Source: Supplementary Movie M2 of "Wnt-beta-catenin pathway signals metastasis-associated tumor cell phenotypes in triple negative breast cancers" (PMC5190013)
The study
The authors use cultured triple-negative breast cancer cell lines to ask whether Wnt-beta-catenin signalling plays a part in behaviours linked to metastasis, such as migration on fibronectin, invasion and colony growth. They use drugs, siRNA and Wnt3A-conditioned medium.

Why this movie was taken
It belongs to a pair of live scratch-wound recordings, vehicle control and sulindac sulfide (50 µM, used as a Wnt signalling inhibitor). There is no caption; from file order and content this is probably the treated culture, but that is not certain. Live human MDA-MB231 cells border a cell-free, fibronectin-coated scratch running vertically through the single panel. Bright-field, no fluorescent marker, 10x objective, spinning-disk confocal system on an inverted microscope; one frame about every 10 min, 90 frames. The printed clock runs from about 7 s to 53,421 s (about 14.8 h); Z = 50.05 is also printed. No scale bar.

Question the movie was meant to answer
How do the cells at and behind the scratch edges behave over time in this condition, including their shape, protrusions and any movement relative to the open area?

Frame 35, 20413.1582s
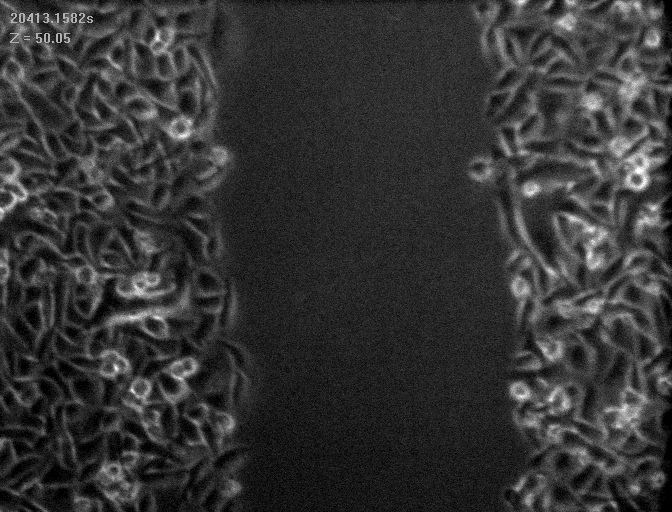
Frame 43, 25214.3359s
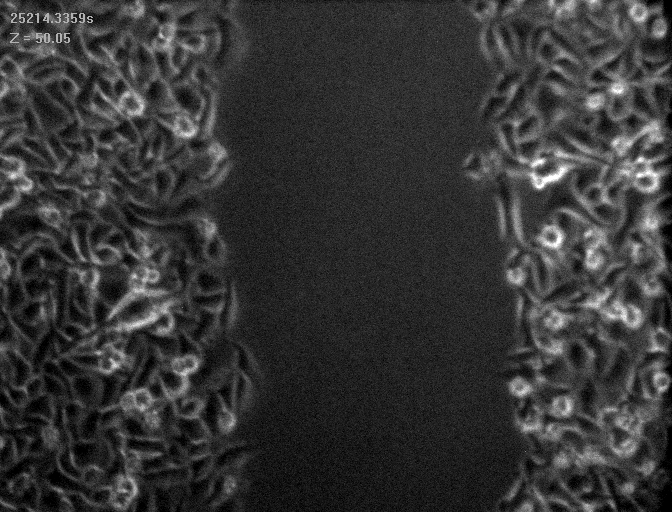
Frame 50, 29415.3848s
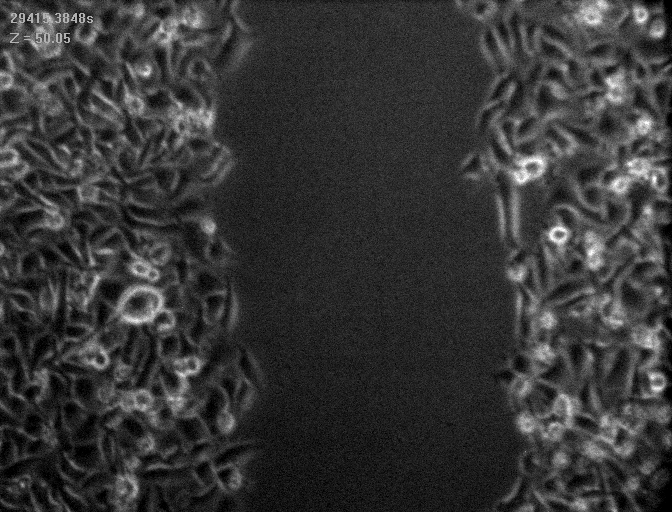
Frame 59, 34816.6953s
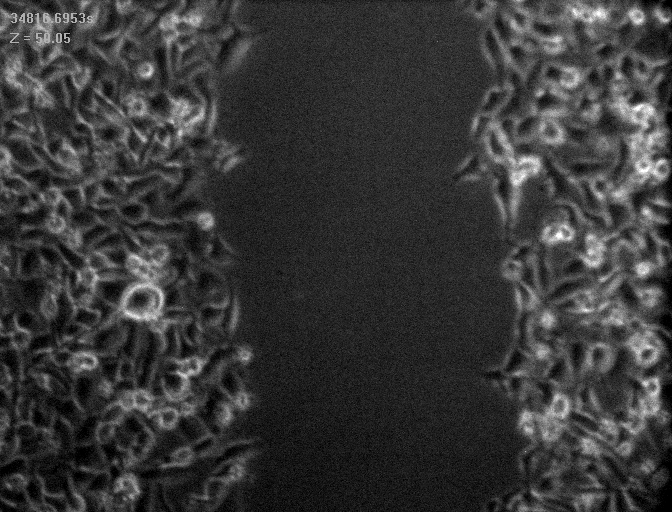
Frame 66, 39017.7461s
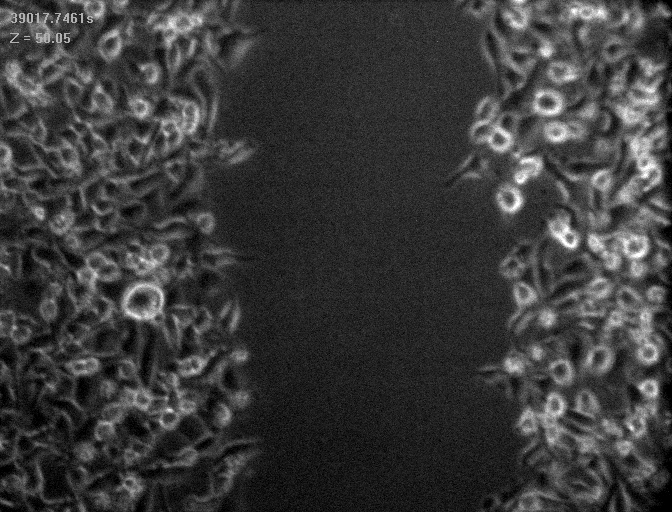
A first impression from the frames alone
The only unit that escapes into the gap may descend from the round body that appeared at the border at frame 34. A round body appears just outside the border at about frame 34. A bulge then stays at that site (frames 35-54), moves outward on a stretched link (59-66), separates by about frame 74 and keeps moving outward and obliquely along the gap to frame 90. It often shows several parallel bright bars, as two closely apposed elongated cells would. The notes treat these as separate episodes, but they occupy one site and could be one lineage, for example an edge cell that rounded or divided and whose product or products left. If so, rounding here was reversible, and the most rounded edge cell became the best migrant while cells still joined to the sheet stalled. Continuity of site is seen. Identity, division and the advantage of being free of neighbours are inferred.

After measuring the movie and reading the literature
A rounded edge cell and neighbour leave together
In one drug-treated scratch-wound film, the only cell-sized body that leaves the left edge seems to contain material from both a cell that suddenly rounded up and its elongated neighbour, but the film cannot show whether the rounded cell recovered, divided or died, and going free did not make it faster.

This is one event in the sulindac sulfide film; the supplement's M2 still carries the same clock and Z value. Cell identity, division and death cannot be tested here, because there is no nuclear or viability marker.

What is seen. A dark edge cell becomes a bright ring within one 10 min step at frame 34. The body turns lumpy, stays bright to about frame 43, and at frames 44-46 opens into a thin outline with a dark centre. The bulge then moves out on a link and is free by about frame 72-74. Drift and clock checks exclude a shift or splice.

Is it one lineage? The first reader inferred that from the site alone. A pixel-tracing test with controls supports a link: 89-90% of the ring's pixels end in the unit at frame 90, against none from three other regions of the sheet. But 81-96% of pixels on a neighbour's bright bars end there too, and those bars were present before the rounding. Backwards, the upper half maps to the ring (71-81%) and the lower leading bar mostly to the neighbour (43-59%, against 7-34% to the ring). So the unit probably contains material from both. Against this, single-point traces of the upper half failed across frames 33-34 in one flow method, and such tracing follows brightness rather than identity.

Did the rounding reverse? The dark-centred outline suggests the cell flattened again. Against it, about 11 of 16 other sudden changes in a gallery became lumpy or compact and did not visibly respread for as long as they could be followed, and an edge neighbour did the same. Remains carried by the neighbour would also fit. Division is unlikely but not excluded: no pair of round daughters is seen.

Is being free an advantage? Not here. Net speed was 7.9 px/h while linked and 7.4 px/h when free. Attached patches were usually slower, but 4 of 35 reached that speed at frames 56-66. Nor was this the only object to leave: a thin piece detached from the left edge and moved 17 px, and a remnant was left on the right.

The paper's Figure 2E has a track ending behind this body, so it was apparently counted; the text passages read do not discuss rounding or lineage. Recovery of shrunken MDA-MB-231 cells after drug washout, with more migration afterwards, is published. What remains new is only the possibility of respreading during treatment and leaving with a neighbour. Nuclear, membrane and caspase reporters at shorter intervals would decide it.

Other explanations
(1) A died and its remains are carried by B: about 0.25. For: the sequence matches the 11 of 16 gallery events. Against: the ball opened to a dark-centred outline at f44-46 and no compact ball is seen in the unit later. (2) A's ball was lost at f44-46, uncovering another cell, and B alone left: about 0.12. Against: no floating ball was seen, and the upper half traces to the ring. (3) A alone, respread, became the whole unit: about 0.1. Against: the lower bar maps mainly to B, though 7-34% maps to the ring. (4) A divided: about 0.07. Against: clean ring in only one or two frames, no pair of round daughters at f34-45; not excluded without a nuclear marker. (5) Loose round cell landed: under 0.05; the dark cell vanishes in the same interval. (6) Drift, splice: under 0.02. (7) Freedom from neighbours speeds migration: not supported, n=1; also 4 of 35 attached patches reached 7.4 px/h at f56-66.

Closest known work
Nearest opened: PMC10290709 (passages): shrunken MDA-MB-231 cells with past executioner-caspase activation regain shape after adriamycin washout, and the surviving population migrates more. Same: a rounded or shrunken cell may recover. Different: caspase reporter, washout, 120 h, many cells; here no marker, drug present, one event. Left as new: only the possible respreading within about 2 h during treatment followed by departure with a neighbour. PMC5190013 (source, opened): same movie and apparently same tracked cell, no lineage analysis. PMC10612326 (opened passages): sulindac sulfide on MDA-MB-231, Notch and mammospheres; cites titles on apoptosis of breast tumour cells (PMC2805153, PMC5962841; tried, not available). PMC12341899 (opened passages): enucleated Amoeba migrate; relevant only to the small detached piece. Not opened, search entries only: PMC5310529, PMC5655817 (anastasis), PMC4872764 (cells on 2D round up to divide).

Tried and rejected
My first draft called the round cell a likely casualty and the migrant a neighbour only; the area-based test with controls and closer frames went against that, so it was withdrawn. Draft gallery count 'of 17 other entries' was wrong: the 17 include this event, so 16 others. Automatic fate statistics (28 of 132 events 'reverted') were not used because passing bright bodies contaminate them; they do allow that some rounding reverses. Thresholded centroids before f76 are clipped by the window, so template tracking was used. Automatic gap widths: treated 309 px at f1, 266 px at f90; control values fail once the gap closes. Searches for wound-edge division or detachment giving faster migrants, and for self-released migrating fragments, gave no direct match; this is not proof of absence.

